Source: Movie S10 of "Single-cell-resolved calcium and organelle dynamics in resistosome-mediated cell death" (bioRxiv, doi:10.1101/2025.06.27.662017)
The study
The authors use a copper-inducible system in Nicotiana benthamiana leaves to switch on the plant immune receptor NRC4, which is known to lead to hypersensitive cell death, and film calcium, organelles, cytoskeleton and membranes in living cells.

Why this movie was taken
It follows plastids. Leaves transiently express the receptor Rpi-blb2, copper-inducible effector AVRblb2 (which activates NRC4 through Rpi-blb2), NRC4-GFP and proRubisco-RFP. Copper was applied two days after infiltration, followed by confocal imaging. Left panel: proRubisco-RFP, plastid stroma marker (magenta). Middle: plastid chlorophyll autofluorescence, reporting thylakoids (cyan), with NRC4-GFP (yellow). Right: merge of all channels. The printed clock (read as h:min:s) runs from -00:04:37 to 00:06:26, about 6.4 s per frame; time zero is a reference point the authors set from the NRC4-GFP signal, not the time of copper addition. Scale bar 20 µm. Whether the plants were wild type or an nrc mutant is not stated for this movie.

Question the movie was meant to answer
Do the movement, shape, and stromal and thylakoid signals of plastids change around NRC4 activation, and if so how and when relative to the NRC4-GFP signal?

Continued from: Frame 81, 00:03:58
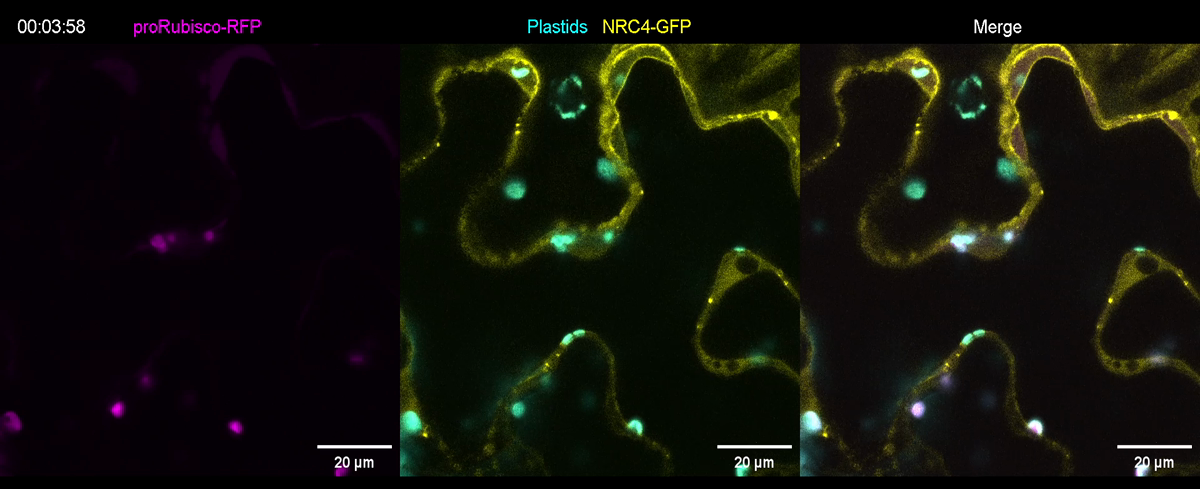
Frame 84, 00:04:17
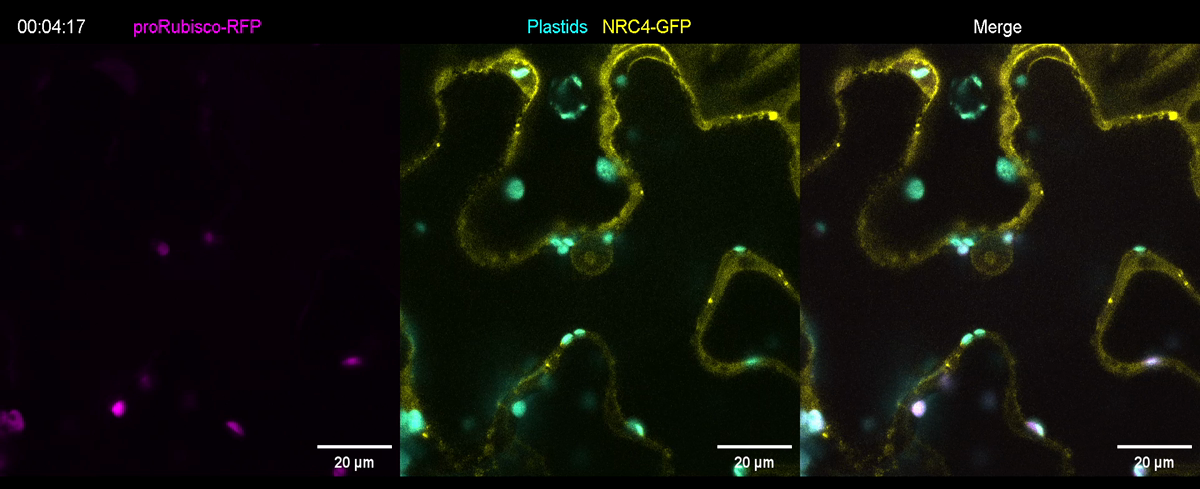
The large cell's vacuole probably ruptures now, less than a minute after a plastid in its upper-right lobe spilled stroma. Until 04:04 a thin NRC4-GFP-lined boundary, probably tonoplast with its cytoplasmic lining, kept released proRubisco-RFP in cytoplasmic pockets. By 04:11 the flank pocket has opened and lost its RFP. The apex and far-side pockets are empty by 04:17, leaving the apex boundary curled with a free end. As the pockets drain, RFP and NRC4-GFP step up faintly but together through the vacuolar space around the nucleus and upper-right lobe, and not inside the right-hand, lower or RFP-poor neighbours. That is the expected dilution of soluble protein into one vacuole, and drift of the focal plane would not respect cell borders. A separate RFP-filled pocket in the upper-left lobe still holds.

The nucleus swings within six seconds from a flattened profile to a sphere projecting into the vacuolar space, as expected if the tonoplast no longer presses it to the cortex. Beside it, a second clustered plastid has lost RFP and keeps chlorophyll, while a third, now in focus, stays filled. The round plastid on the crest's far flank flattens against the cortex.

The right-hand cell looks intact: its tip pocket disappears by 04:17, and its lower plastid sharpens with both signals. NRC4-GFP puncta persist, so they outlast vacuolar collapse.

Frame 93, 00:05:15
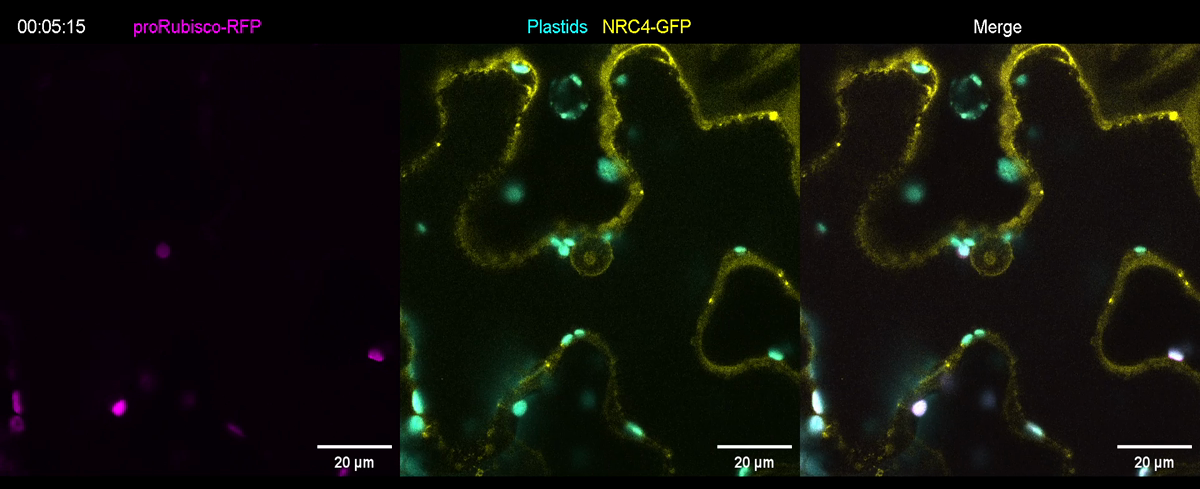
The field is now split: the collapsed cell has little intact stroma left, while the right-hand cell still streams. The plastid on the nucleus's far side loses its remaining proRubisco-RFP between 04:23 and 04:30 and keeps most of its chlorophyll, so it probably ruptures, leaving one round RFP-filled plastid in the nuclear cluster. The nucleus stays spherical and no strands return, consistent with lasting loss of vacuolar tension. The RFP held in the upper-left lobe's pocket disappears rather suddenly between 04:49 and 05:02, so that last compartment probably opens too.

On the crest's far flank, a plastid's RFP dwindles to a sliver over about a minute, falling by half while chlorophyll drops only about a tenth. This suggests slower leakage than the six-second emptyings, although its flattened profile may contribute.

The right-hand cell opens and closes a pocket at its tip between 04:23 and 04:49, and its intact lower plastid slides about 6 µm along the cortex. At the far left, an RFP-filled plastid of another cell enters the optical plane by 05:15. The older RFP-poor plastids stay in place, and NRC4-GFP puncta persist. The neighbours' health therefore probably means they have not yet switched, since the puncta on their borders can belong to the collapsed cell.

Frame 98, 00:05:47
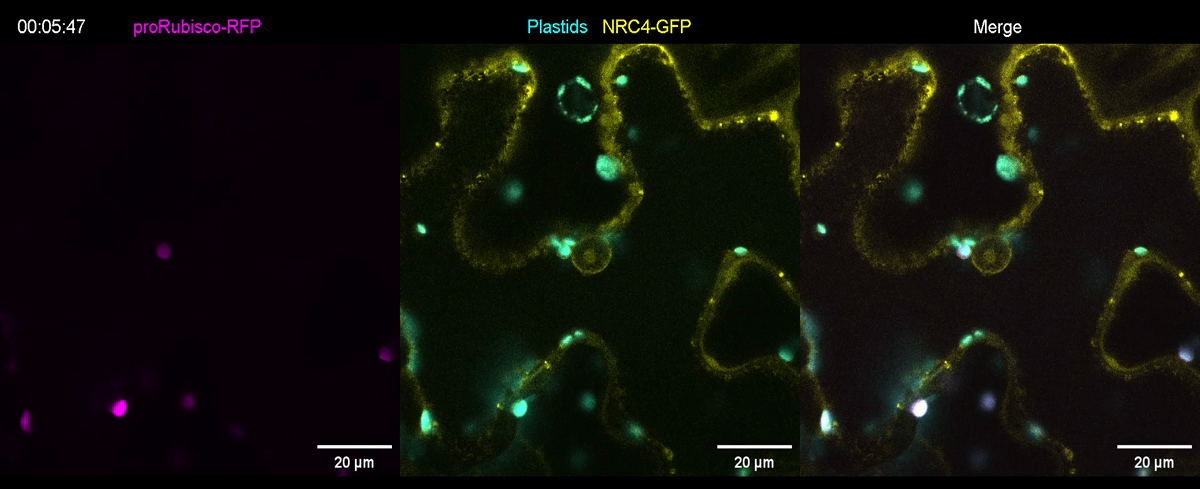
The tissue probably shifts slightly in depth now, perhaps from turgor loss in the collapsed cell or from simple drift, rather than entering a new stage of plastid damage. Several RFP-poor plastids sharpen together, including the patchy sphere, whose chlorophyll now forms a clear ring of peripheral patches. One is informative: a plastid left of the nucleus, which carried proRubisco-RFP around time zero, sharpens with bright chlorophyll and no RFP, so it too has lost its stroma. Meanwhile plastids at the upper lobe, crest and far flank blur, and the upper-left cortex broadens. The far-flank plastid now loses chlorophyll brightness as well, but its RFP had already fallen much further.

In the lower neighbour's interior, a blurred plastid brightens in both signals, showing that stroma survives in that cell. At the far left, an RFP-filled plastid of another cell slides about 5 µm toward its neighbour, which disappears from view by 05:34. The right-hand cell's lower plastid slides on a few micrometres and then dims in both signals, so residual streaming is likely. In the collapsed cell, the plastid beside the spherical nucleus keeps its RFP, and no new abrupt emptying is visible. NRC4-GFP puncta persist.

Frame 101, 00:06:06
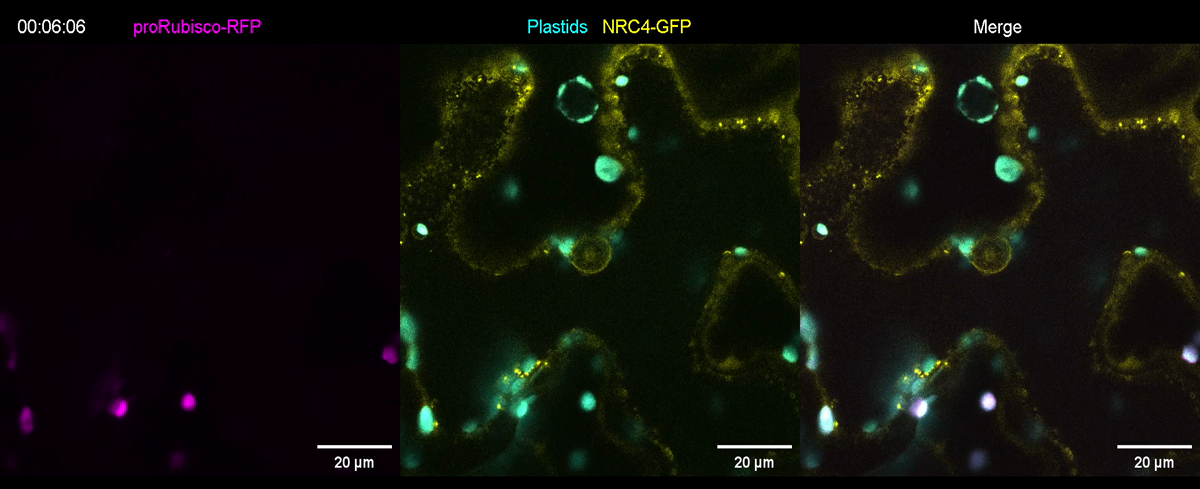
The last plastid beside the nucleus that still held stroma now empties abruptly, so plastid rupture continues nearly two minutes after that cell's probable vacuolar collapse. It is filled with proRubisco-RFP at 05:53 and has lost it by 06:00, while chlorophyll persists at the same spot and merges into the cluster. Sinking out of the optical plane would have dimmed both signals.

The tissue or focus shift continues: the upper-left cortex turns increasingly face-on, showing NRC4-GFP puncta scattered across its surface, as expected of clusters at or near the plasma membrane. As the plane moves, the upper-right lobe plastid that emptied and blurred earlier comes back sharp and bright in chlorophyll with no RFP, so its loss of stroma was real. Crest plastids blur, while the lower neighbour's interior plastid sharpens and brightens in both signals, so its stroma is intact. Extra puncta on the crest flank could be newly in view rather than newly formed.

The brightest RFP-filled plastid near that flank still keeps its full RFP at 06:06, though its chlorophyll now sits to one side, and weakly labelled chlorophyll bodies are coming into view beside it. This could be an early change in shape or simply a new section through it.

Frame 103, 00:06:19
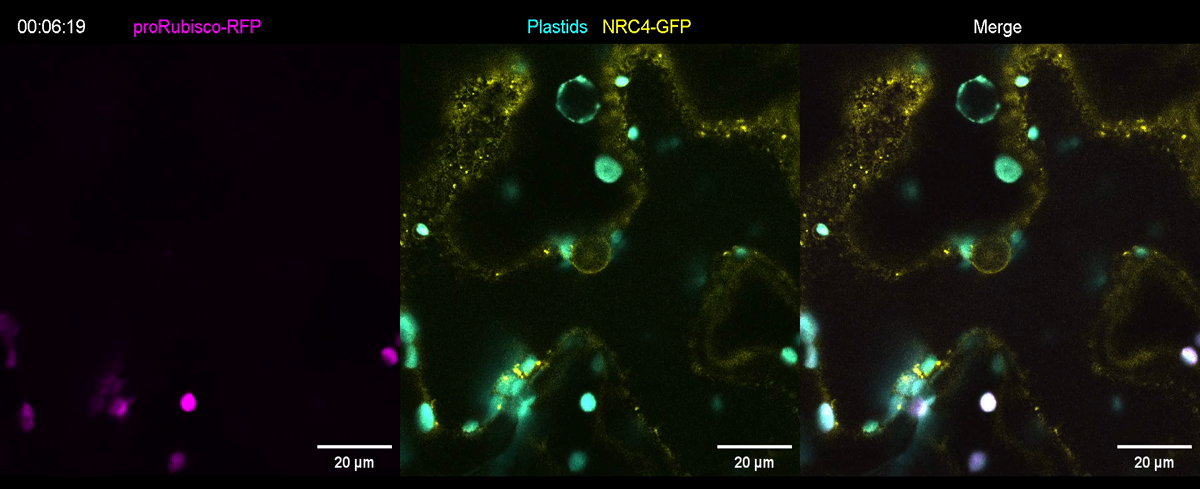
The plastid near the crest flank may be losing stroma, but the optical plane is moving too fast here to tell leakage from movement in depth. Its proRubisco-RFP is still compact and bright at 06:13; by 06:19 it is dimmer and less regular, while its chlorophyll is weaker and lies to one side. Patchy RFP nearby strengthens, but it coincides with neighbouring chlorophyll bodies that are themselves coming into focus. It could be residual stroma in weakly filled plastids rather than protein released around them. The lower neighbour's interior plastid stays compact and full of both signals.

In the collapsed cell's upper-right lobe, the plastid that lost its RFP before the others in focus also sharpens, with bright chlorophyll and no RFP. Its stroma was therefore lost earlier, not merely hidden by defocus.

In the upper-left lobe, the increasingly face-on cortex shows NRC4-GFP puncta among small rings about 1–2 µm wide. These could be vesiculated membrane, or cytoplasm around organelles that exclude the protein. The nucleus loses its inner ring, probably because the section no longer crosses the nucleolus.

The right-hand cell's cortex blurs into a double contour, probably an oblique view. The RFP-filled plastid at its edge persists, with no sign of collapse.

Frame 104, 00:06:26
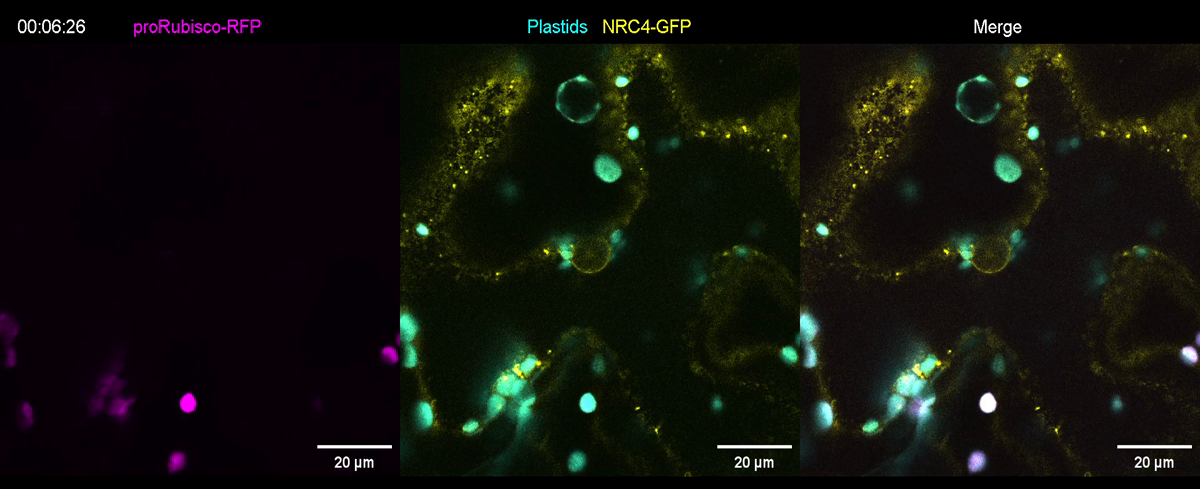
The plastid near the crest flank continues to dim, and whether it leaks stroma or leaves the optical plane stays open. Its proRubisco-RFP has fallen by about 40% since 06:06, while weaker RFP patches brighten inside the neighbouring chlorophyll bodies as those sharpen. Leakage would lower RFP this way, but a section moving off this plastid and into weakly filled neighbours would look the same. A plastid farther along the flank loses RFP, but its chlorophyll shrinks too, so depth could explain that one.

The lower neighbour's interior plastid and the right-hand cell's edge plastid stay RFP-filled, and another below brightens. The small rings in the upper-left lobe become indistinct as its cortex shifts, leaving their identity open, while NRC4-GFP puncta persist.

Overall, in the one cell that collapses, NRC4 clustering and strand breakdown came first, then plastid rounding with stroma pooling beside thylakoids, then stromal loss from about two and a half minutes, and then the probable vacuolar rupture at about 04:11. Chlorophyll outlasts stroma, suggesting envelope failure precedes thylakoid loss. The right-hand neighbour streams and keeps its plastids filled throughout. This order does not prove that clustering causes rupture.

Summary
In these leaf epidermal cells, copper-induced AVRblb2 activates NRC4 through Rpi-blb2. Other work shows that activated NRC4 forms calcium-permeable resistosomes at the plasma membrane. One large, lobed pavement cell fills most of the field and runs through the whole response. Until about -01:00 its cytoplasm streamed, probably along actin, and intact plastids slid and turned. From about -01:05 NRC4-GFP gathered into stable puncta, spreading round its outline within two minutes while its strands broke up. Its plastids rounded from just before time zero, and stroma pooled beside thylakoids. From 02:28 proRubisco-RFP entered the cytoplasm, and between then and 06:00 its visible plastids emptied, mostly in single 6 s steps, keeping chlorophyll; this probably means envelope rupture. At 04:11 cytoplasmic pockets opened, RFP and NRC4-GFP rose faintly through the vacuole, and the nucleus became spherical, so the tonoplast probably ruptured. The right-hand cell streamed past 05:00 and kept its plastids filled. After 05:30 the optical plane shifted, making late changes near the crest flank hard to read.

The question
Largely yes, for one cell. Movement: strands break up from about -01:00, plastids nearly park by -00:26, and no strand returns. Shape: oval plastids become nearly round, width-to-length ratio rising from about 0.6–0.7 to 0.9 around -00:20 to 00:06, others by 01:30, while the right-hand cell's plastid stays near 0.5. Signals: from about 01:00 stroma and chlorophyll separate within plastids; stroma is released from about 02:28. The clearest case is the upper-lobe plastid, filled at 02:47 and empty at 02:53 with its chlorophyll folded into a crescent. Three plastids that lost RFP while blurred later came back sharp in chlorophyll without RFP, so defocus does not explain their loss. All of this follows the first puncta. Causation is not shown: there is no inactive control, the genotype is unstated, and one cell collapses.

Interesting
1. Plastids of one cell empty from 02:28 to 06:00, often within one 6 s frame, two of them in the same frame about 80 µm apart. A stress shared across the cell, with a failure threshold set by each plastid's swelling, would explain this. I am confident of the abrupt losses, less so of osmotic rupture. Fast 3D imaging with envelope and stromal markers, with and without osmotic support, would test it.

2. Stroma spills up to about 100 s before the vacuole opens. Plastid failure might promote collapse, or both might follow ionic stress. The order is secure in this cell; the link is a guess. A tonoplast marker and vacuolar dye, imaged with a calcium sensor, would test order and cause.

3. The collapsing cell and its streaming right-hand neighbour share a border yet differ completely, and puncta on that border may belong to the collapsing cell alone. Swollen, RFP-poor plastids in another neighbour predate time zero and barely change; they may be earlier casualties or poorly transformed. Following many cells from copper addition, with uniform stable markers and inactive NRC4, would show whether each cell switches independently.

